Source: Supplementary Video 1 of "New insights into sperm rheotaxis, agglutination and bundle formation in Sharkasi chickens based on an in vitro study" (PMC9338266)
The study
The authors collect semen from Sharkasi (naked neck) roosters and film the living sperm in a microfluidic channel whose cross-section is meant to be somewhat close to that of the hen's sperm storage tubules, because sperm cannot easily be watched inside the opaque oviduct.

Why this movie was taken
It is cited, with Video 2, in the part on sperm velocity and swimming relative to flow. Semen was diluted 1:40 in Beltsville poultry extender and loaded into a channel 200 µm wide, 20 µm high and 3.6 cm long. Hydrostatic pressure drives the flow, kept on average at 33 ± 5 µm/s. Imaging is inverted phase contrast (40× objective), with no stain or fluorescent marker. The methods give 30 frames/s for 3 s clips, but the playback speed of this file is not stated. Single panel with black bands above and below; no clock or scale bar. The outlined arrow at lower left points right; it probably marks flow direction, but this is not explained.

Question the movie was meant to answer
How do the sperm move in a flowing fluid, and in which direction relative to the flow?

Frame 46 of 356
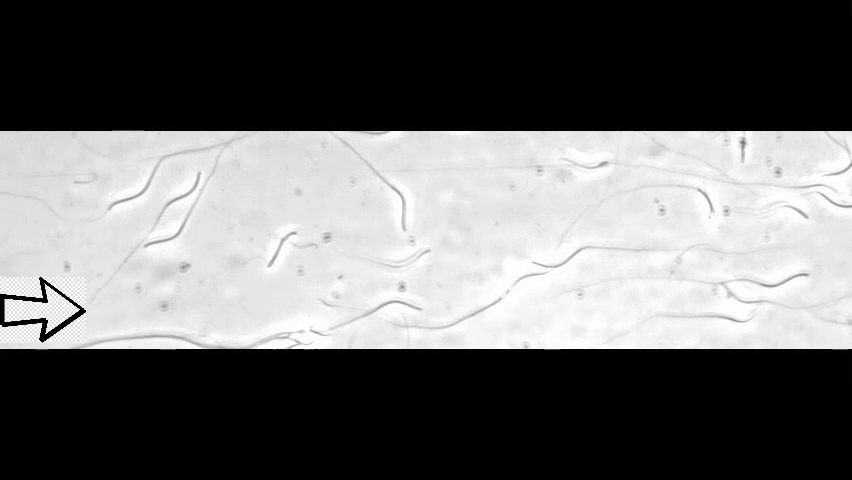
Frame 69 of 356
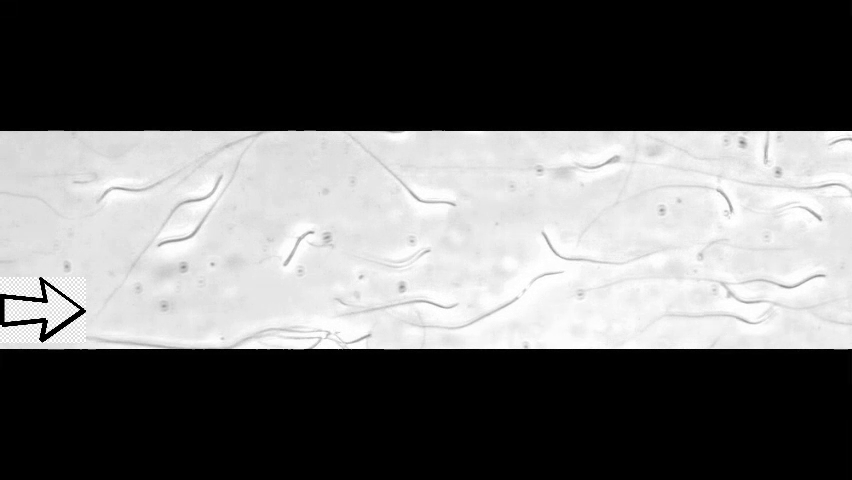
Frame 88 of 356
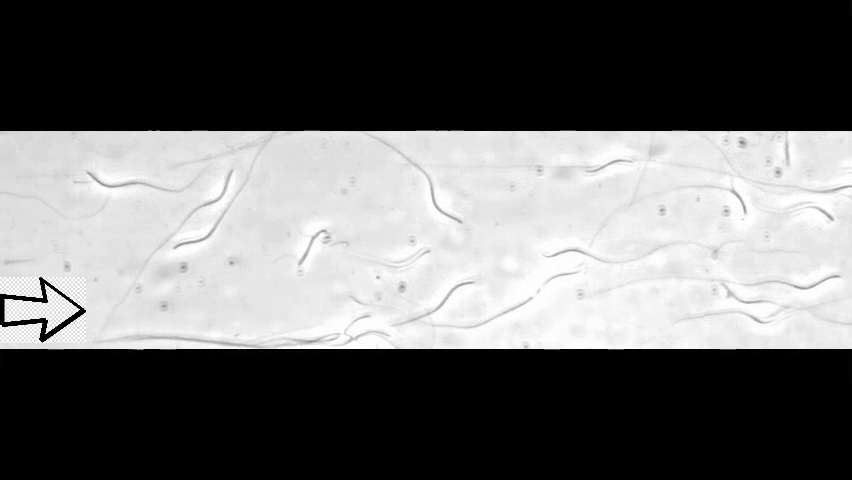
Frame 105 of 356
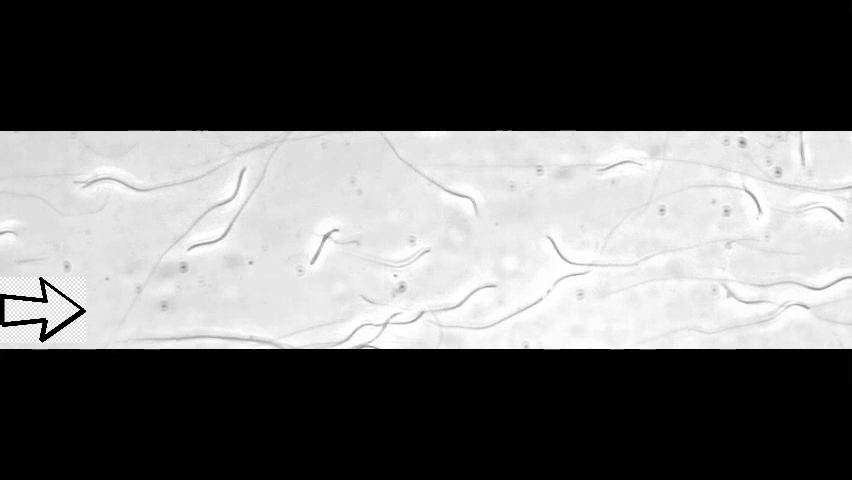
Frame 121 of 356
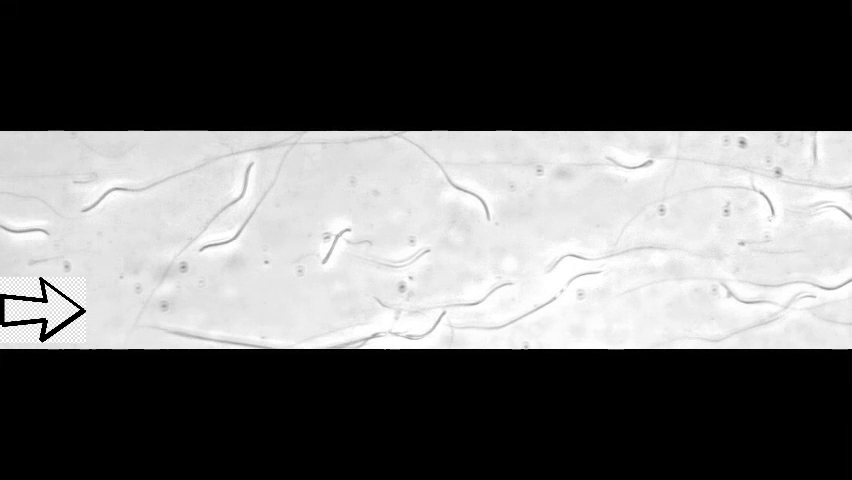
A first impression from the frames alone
Large flagellar swings with almost no propulsion. Seen: from about frame 30 this cell swings its front repeatedly and widely, yet it ends only slightly further downstream than passive cells and only a little closer to mid-channel. The part of its flagellum behind the front often looks nearly straight. The downstream swimmer, which also swings its front, travels at about three times drift. Established: thrust in viscous fluid needs bends that travel along the flagellum. Inference: bends in this cell may die out near the front, or its hidden rear flagellum may be stuck, inert or dragged, so beating does not become travel. Being motile is then not the same as being able to hold against flow.

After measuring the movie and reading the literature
A chicken sperm beats but barely gets anywhere
One chicken sperm, first still and then beating at its front end, drifted along the channel about as fast while beating as while still; its bends faded towards the tail, but why it made so little headway was not settled.

What cannot be tested comes first: the rear of this sperm's tail is outside the frame, so what loads it is not seen. One test of my earlier reading also failed, as explained below.

One sperm (1 of 1) enters with its tail leaving the top edge and its front pointing down and along the flow. For frames 3-28 its front is frozen in a hook; at about frame 29 it begins to beat. Its front drifts along the channel at 0.83 px/frame frozen and 0.85 beating. Because it lies about 42 degrees across the flow, steady swimming should carry it to mid-channel; averaged over frames 31-300 it does not. So the first reader's observation holds as a net statement for that window. It is not a steady state: the tip moves back until about frame 210, then advances, and is visibly deeper at the end.

I had argued that moving back while beating needs an outside pull. Separating sliding from turning removes that. Visible length shrinks at 0.187 +- 0.064 px/frame in frames 121-210, but at 0.188 +- 0.064 while frozen, when the rear also turns. Passive motion is therefore as large as the effect, and the frozen phase is a rough comparison, not a clean control.

Bends do travel rearwards, so this is not a wagging front on a rod. They fade from 33 degrees of spread near the tip to about 5 at 95 pixels. Both upstream swimmers traced (2 of 2) beat faster and keep larger bends further back. The one downstream swimmer traced speaks against fading as the cause: it fades alike, has similar calculated thrust, and still outruns drift, at 1.2-1.7 times, not three times. The drag calculation also falls several-fold short of the upstream swimmer's real speed.

My choice, at about even odds, is a slow, fading beat on a long passive rear, with thrust too small to see above passive motion. Attachment to other tails remains possible (about 0.3): threads seem continuous at the top edge and joined tails are plain in Video 2, but crossing in projection looks the same, and a fixed-length link to the upper-left swimmer is ruled out because the two separate. Wall attachment of the visible tail is excluded.

The source paper already says oscillating heads drag stuck tails and bundles are slower, and that side-to-side motion was ignored in scoring motility. Its Figs 1-3 show the device and bundles, not this cell. Tethered mouse sperm that beat without travelling are known. What remains is one measured chicken example; no wider group is claimed.

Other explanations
Tail attached to or sliding on other tails beyond the upper edge, about 0.3. For: a thread seems continuous with A's tail at the top edge (frames 120, 180, 240, 280); joined tails are plain in Video 2 and in Fig 2-3. Against: crossing in projection looks the same; visible length shortens at 0.187 +- 0.064 px/frame in frames 121-210 but at 0.188 +- 0.064 in the frozen cell, so slip does not show a pull during beating; A and V separate at about 1 px/frame, which rules out a fixed-length link between those two in frames 61-134; A then advances, length +0.165 +- 0.061 (frames 211-304).
Shear, turning or neighbours moving the cell, about 0.1 as main cause. For: depth of the front follows rear angle (r 0.52) about as well as visible length (r 0.48), and the rear turns without beating. Against: small net turn over 31-304 (-0.021 +- 0.022 deg/frame).
Really swimming in slower flow near a wall, about 0.1. Against: no mean cross-channel motion and similar speed when frozen; but beating from frame 211 on does go with advance.
Tail fixed to the wall: excluded for the visible tail, whose row-25 crossing moves 0.894 +- 0.018 px/frame.
Repeated frames or tracing error: unlikely over frames 3-304. Out-of-plane rotation: not excluded.

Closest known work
Nearest opened: PMC4354980 (passages): mouse sperm loosely tethered to surfaces or to each other beat, and one then detaches with no change in beat frequency. Same: beating separated from travel. Different: mammal, head-end tethers, no flow.
PMC9338266 (opened): same movie; same idea of oscillating fronts dragging adhered tails; no waveform or single-cell tracking.
Abstract only: PMC8159377 (tethered mouse waveforms), PMC4804285 (human flagellar motion in rheotaxis), PMC4664960 (lactic acid and quiescent bird sperm).
Left as new: one chicken sperm in flow with a frozen-then-beating record and a measured bend-fading profile. None of the searches returned this for bird sperm; that is a limited search.

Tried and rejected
Withdrawn: my earlier claim that backward slip while beating needs an outside pull; the frozen cell shortens at the same rate. Withdrawn: that the frozen phase is a clean own-control; it lasts 26 frames and the cell turns meanwhile. Withdrawn: that the drag calculation ranks A as near-weakest for a reason specific to A; D is no higher at one tail length.
Also rejected: first U and D tracks, on a passive neighbour (redone); cross-correlation lags beyond 40 px in A and D, aliased; first drag calculation, over-smoothed in time; V's spectral peak; row-6 and row-15 tail crossings (one noisy, one failed); tip track after frame 304. No micrometres or hertz: scale and playback rate are unknown.

